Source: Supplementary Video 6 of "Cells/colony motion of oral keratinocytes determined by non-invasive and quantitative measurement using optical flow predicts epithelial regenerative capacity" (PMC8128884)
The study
The authors grow human oral mucosa keratinocytes as a flat monolayer, film them without labels, and use an optical-flow algorithm to measure the motion of cells and colonies. They ask whether this could serve as a non-invasive quality check before cells are used to make tissue-engineered oral mucosa.

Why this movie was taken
It is the representative example of the measurement, showing first-passage (p1) cells, apparently under the standard culture protocol, filmed from about 50% confluence. It is a single full-screen phase-contrast view (×4 objective), with no fluorescent marker. The overlaid blue marks are displacement vectors computed between one image and the next; they are not a stain. The pale border is not explained. Images were taken every 8 min for 4 h (31 images; this file has 30 frames). No clock is printed. Printed scale bar 100 µm.

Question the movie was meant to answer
Can displacement be mapped across a whole field of p1 cells and colonies, and where and how much do they move between images?

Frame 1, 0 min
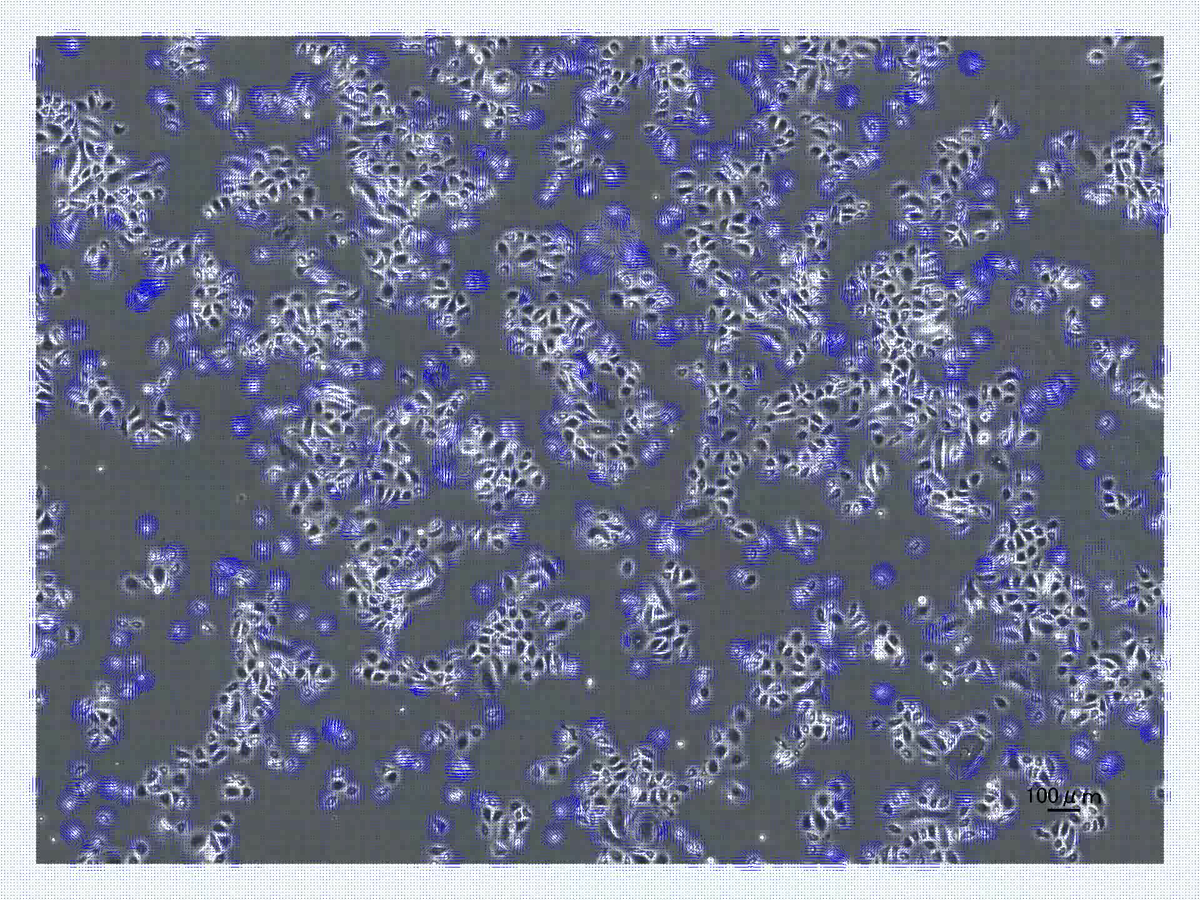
Human oral keratinocytes, one passage out of the tissue, are spreading over a culture surface as a patchwork of irregular colonies and many single cells, with roughly half the surface still bare. In the mouth, their basal progenitors divide and migrate to renew and repair the mucosa. In culture, keratinocytes generally crawl by pushing out actin-rich lamellipodia, gripping matrix through integrins and contracting with myosin, while cadherin and desmosome contacts couple neighbours. How strongly these cells are coupled depends partly on medium calcium, which is not stated here; later work from this group used 0.06 mM, a low level (PMC10392064).

Most cells are small, compact and polygonal to oval, and phase contrast outlines them separately even inside colonies. That fits a proliferative, loosely joined population, though morphology alone cannot prove it. Scattered among them are a few very large, flat cells, roughly 100–150 µm across, which may be further along in differentiation. Some very bright, round cells could be dividing, loosely attached or dying.

The experiment asks how this mixture of free and coupled cells moves. Over the first 8 min interval, displacement vectors crowd around isolated cells and many colony margins, while several colony interiors carry fewer. Free edges give cells room to protrude, and neighbours probably restrain those inside. However, optical flow also registers shape change, so a dense patch need not mean that the cell travelled, and one interval cannot show persistence.

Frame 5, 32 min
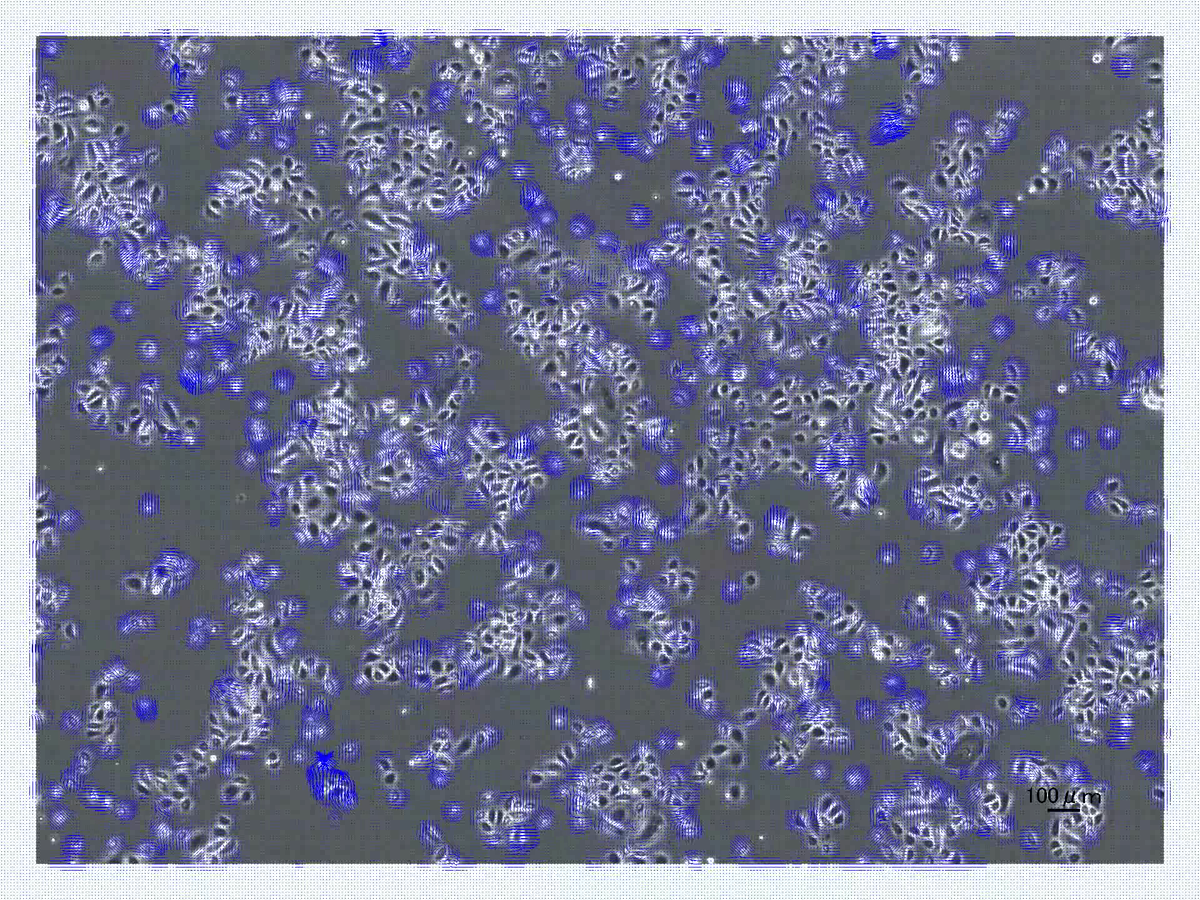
The keratinocytes reorganise locally while the larger colonies hold their places. Fixed specks on the dish stay put, so this is cell movement rather than stage drift. Between the central colonies, one small compact group stretches and becomes part of a longer strip with cells beside it, probably by spreading and forming new contacts.

Motion also gathers pace. Vectors thicken across the field over the first 24 min and fill parts of colony interiors, perhaps as cells recover from handling. Interiors still move less than margins, and free cells move most, so the edge-versus-interior contrast holds, without any clear colony-wide direction. Free cells that can be followed keep nearly straight paths at about 1–2 µm/min. The very dense patch near the lower margin marks a large bright free cell closing on a small group at nearly 5 µm/min; the vectors spread over the group itself, which barely moves, are probably mismatch.

Several flat cells turn bright, round and stationary, as cells do on entering mitosis (PMC7423972). One in the lower-left colony is covered by dense vectors at 16 min and is round with few vectors by 32 min, so a brief dense patch can be a cell retracting rather than travelling.

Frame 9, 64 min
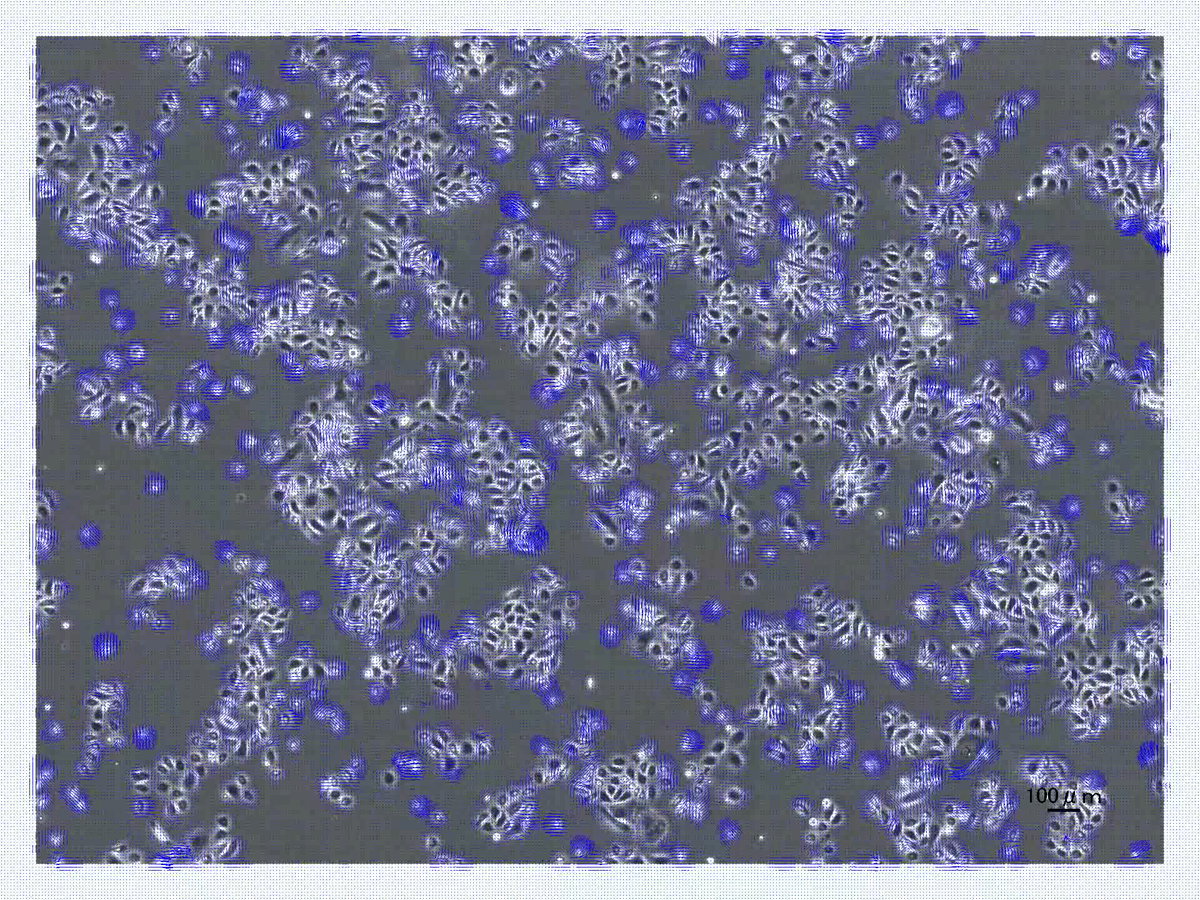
Free keratinocytes are migrating persistently while colonies remodel around them and some cells divide. Two isolated cells beside the left-hand colonies keep heading in roughly opposite directions across successive intervals, one covering about 60 µm and the other about 90 µm in 32 min (roughly 2–3 µm/min). Opposite paths rule out a shared drift, and the steadiness suggests each cell holds a polarised front, probably through Rac-driven actin assembly with contraction behind.

At the lower edge of the left-central colony's right lobe, the dense vectors from 40 min follow one large bright cell, which crawls about 80 µm and flattens against the lobe by 64 min, so the lobe recruits a free cell rather than protruding and contracting. Below it, another colony becomes more compact while its connecting arm thins, so contacts appear to loosen as well as form. The large cell that approached the small group near the lower margin has reached it by 48 min.

Division is now visible. In the lower-left colony, the cell that rounded at 32 min stays bright and still until 48 min, then appears as two daughters at 56 min. Rounding probably reflects cortical myosin tension and reduced matrix grip, which would halt its crawling.

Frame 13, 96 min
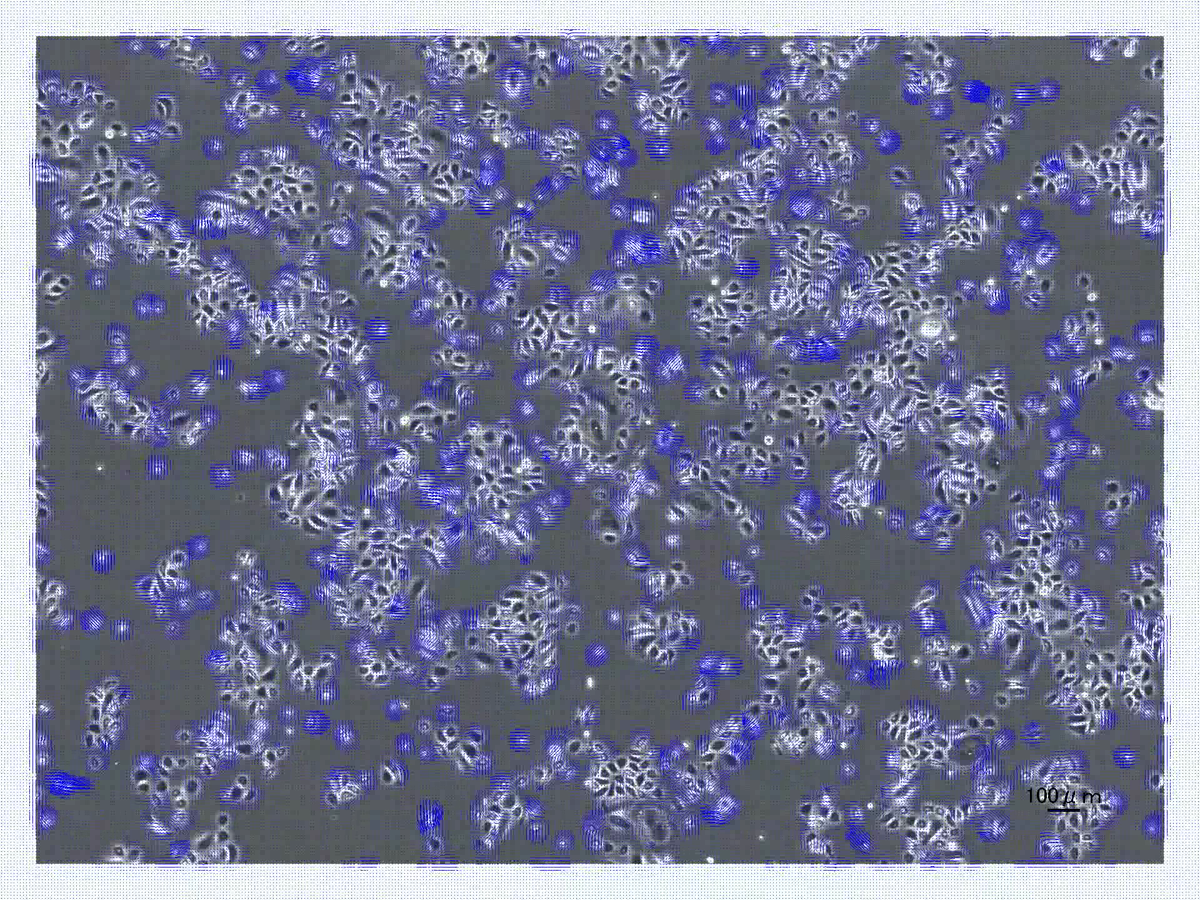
Small keratinocyte groups keep regrouping and tightening while cells round up and divide among them, and large colonies stay in place. In the right-central field, a compact group beneath a large colony is not isolated: a thin file of cells already reaches toward the colony at 64 min. From 80 to 96 min that file is rebuilt as a short stack of about four cells between the two. Crawling into contact and cadherin adhesion could hold such a neck, but phase contrast cannot show whether its cells are joined.

Low in the centre, a loose, oblique group gathers into a compact rosette while a few cells lie apart from it. Probably actomyosin tension draws the coupled cells together and weakly attached ones escape.

The large cell that settled against the left-central colony's right lobe no longer stands out, consistent with incorporation. At the left edge, a solitary cell that rounded by 64 min pinches into two at 88 min, and a rounded cell in a small lower-right colony divides at 96 min. Each stayed bright and almost free of vectors for several frames beforehand. This culture is therefore proliferating as it moves, and patches of stillness can be cells in mitosis.

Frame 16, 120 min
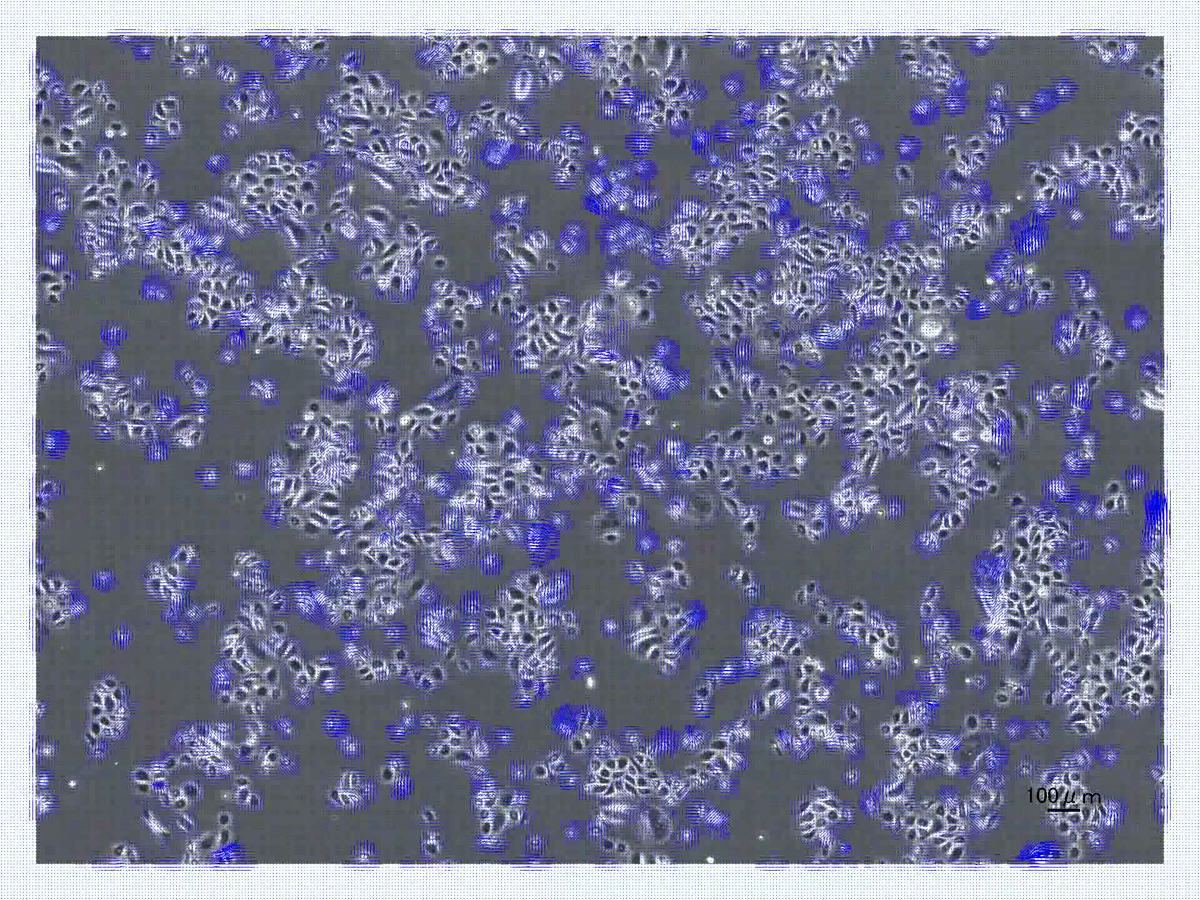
The keratinocytes keep closing short gaps cell by cell while new daughters are added to the patchwork. In the open space beside the central colony, two neighbouring small groups draw together by 112 min and remain one compact cluster at 120 min. In the lower field, about five free cells line up in an oblique file by 112 min; its leading cell crawls ahead and comes up against the colony to its right by 120 min, while those behind still trail in the open. Beneath the right-central colony, loosely spaced cells form an oblique band toward the neighbouring mass. Lamellipodial crawling until cells touch, followed by cadherin adhesion, could produce these changes; chance encounters between motile cells may be enough to start them.

The neck beneath the right-central colony is now essentially one spindle-shaped cell lying between the two groups, so whether it carries tension is unclear.

A rounded free cell in the lower-right field pinches at 112 min, and its two daughters are separating at 120 min; another division is completed beside the central colony by 112 min. Vectors also cover colony interiors without a common direction, so contact still permits local jostling. The very dense patch at the right edge appears only at 120 min, where something may be crossing the edge of the field.

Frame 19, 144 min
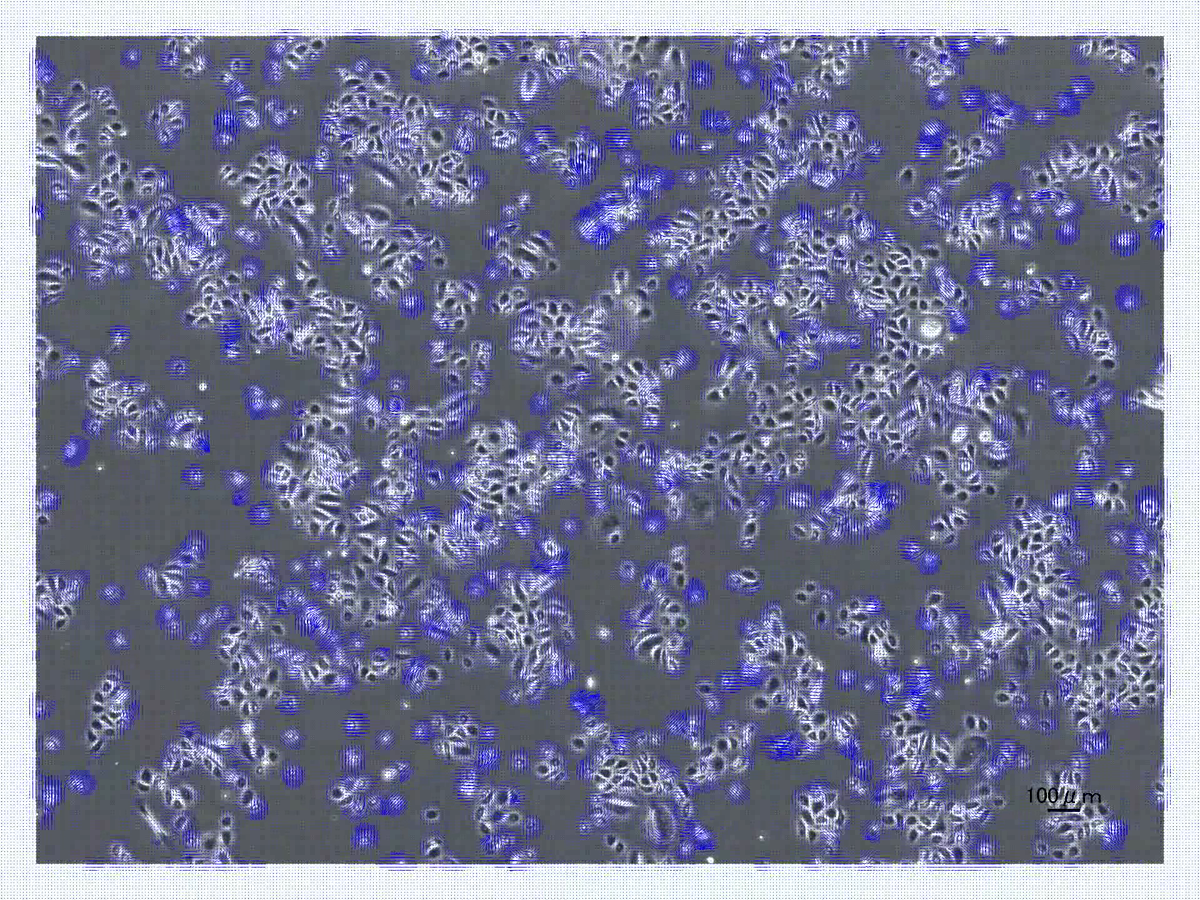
The keratinocytes keep gathering in one place while loosening in another, so consolidation is not one-way. Left of the upper-central colony, loosely scattered bright cells, some of them large, draw together step by step, forming an oblique band by 136 min and a tighter elongated cluster at 144 min. Dense vectors recur around them at every interval, so this looks like sustained convergence, probably crawling into contact followed by adhesion and actomyosin tension.

Near the centre, the dense oblique patch at 128 min covers one large cell with a ragged, sheet-like front. It crawls away from the left-central colony at about 2–3 µm/min and by 144 min stands apart, its front almost touching an extension of the colony below. Its broad lamella probably pulls it between the two.

The spindle-shaped cell beneath the right-central colony persists, although the group below it is loosening. At the right edge, a large round cell has entered the field by 128 min, which explains the dense patch there at 120 min as a real arrival. Along the lower edge of the central-right colony, two rounded cells divide: one splits at 136 min, and the other elongates at 136 min and is two cells by 144 min.

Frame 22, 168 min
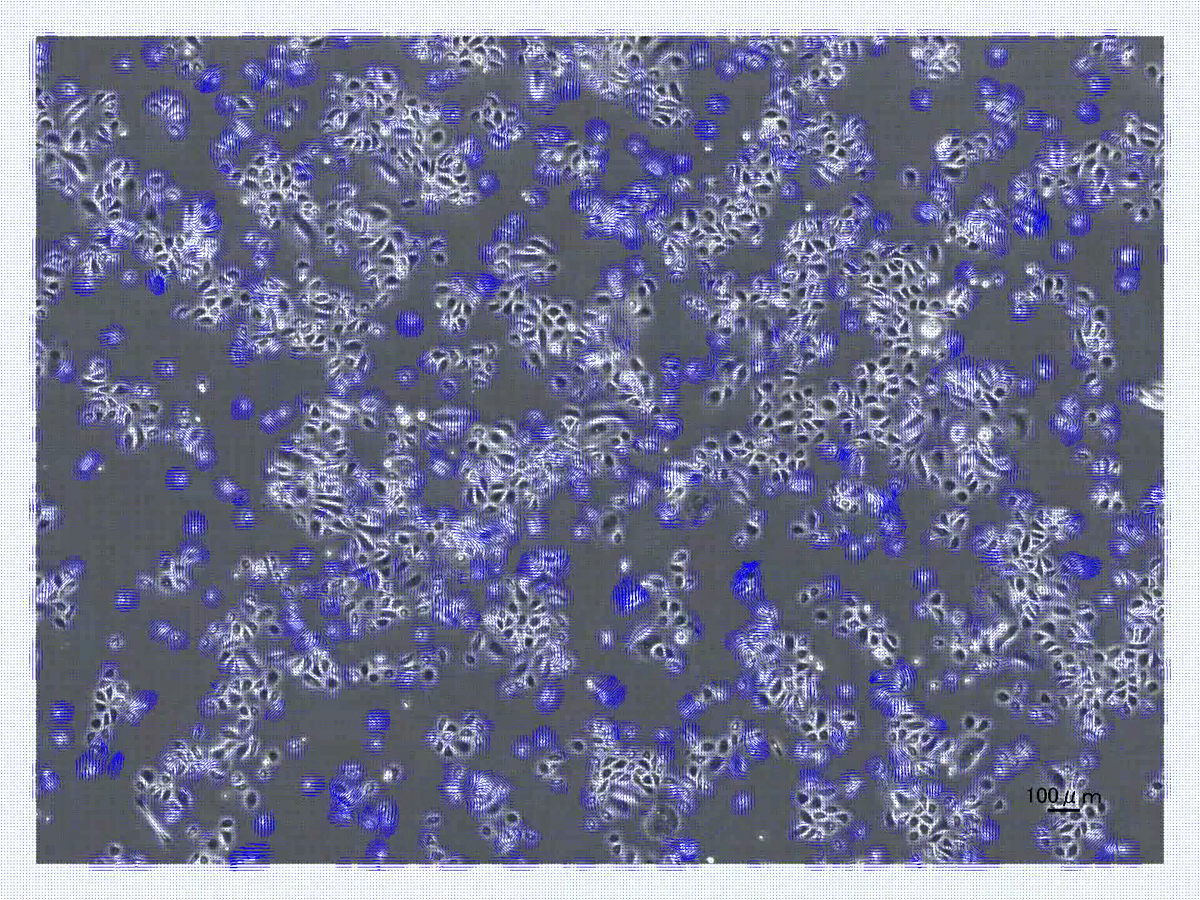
The keratinocytes keep trading contacts: some groups reach toward neighbours while others open up. The cluster that had gathered left of the upper-central colony tightens no further. It broadens into a band whose end comes close to the colony by 168 min, so contraction has given way to spreading, and new protrusions probably close the gap. In the lower field, a trio of cells between colonies barely moves until 168 min and is still short of the colony tip below it; the dense vectors then mark the start of a move, not a finished bridge.

Nearby, a small colony bulges along its left flank at 152 min, and one large cell stands mostly apart from 160 min, probably because its traction outpaced weak adhesion. Beneath the right-central colony, a compact group loosens into an open ring, so joining does not guarantee lasting compaction.

Between the lower colonies, a large free cell with a fan-like front crawls past a stationary bright body through all three intervals at about 3 µm/min, without a clear pause. Elsewhere cells divide: in the lower-left field and in the upper-left colony, rounded cells have each become two by 168 min.

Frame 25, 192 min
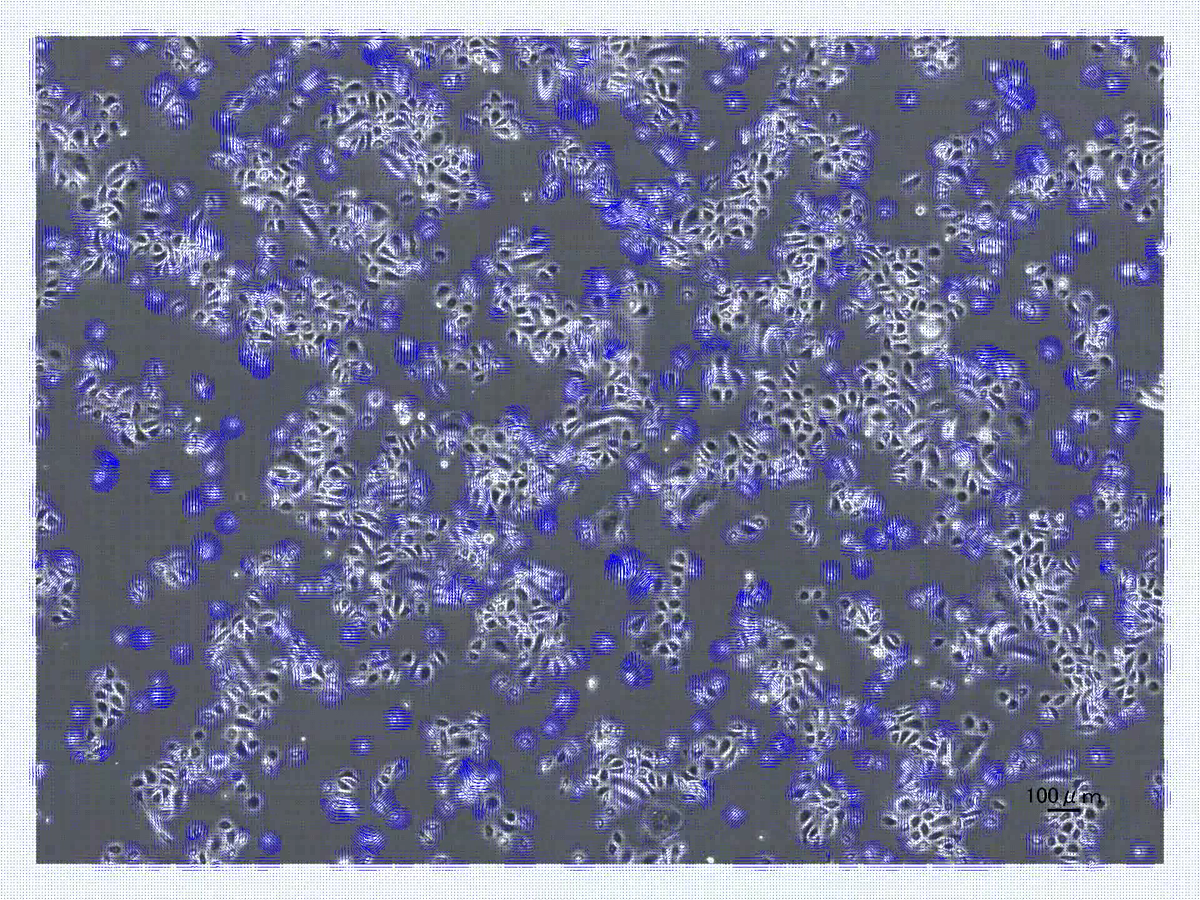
The keratinocytes still merge and disperse side by side, and mitosis is one reason contacts change. In the lower field, two cells of the trio swing down in file to meet the colony tip by 176 min. The cell left at the top rounds up by 184 min: the bright, stationary body there is that cell, now with few vectors over it. Rounding probably removes its pull while its neighbours keep crawling. Left of the upper-central colony, the spreading band now forms a nearly continuous oblique chain, again favouring protrusion into contact.

Beneath the right-central colony, the open ring breaks up from 184 min, leaving a small compact group with several separate cells. Weak adhesion, outpaced by traction at free edges, would explain this. In the left-central colony, a rounded cell is two by 184 min.

Between the lower colonies, the large fan-fronted cell travels steadily away from the fixed bright body for all three intervals, covering roughly 100 µm in 24 min. At about 4 µm/min, it outruns typical free cells here, which move at 1–3 µm/min. Its dense vectors track real travel, whereas nearby a compact group with equally dense vectors mainly elongates.

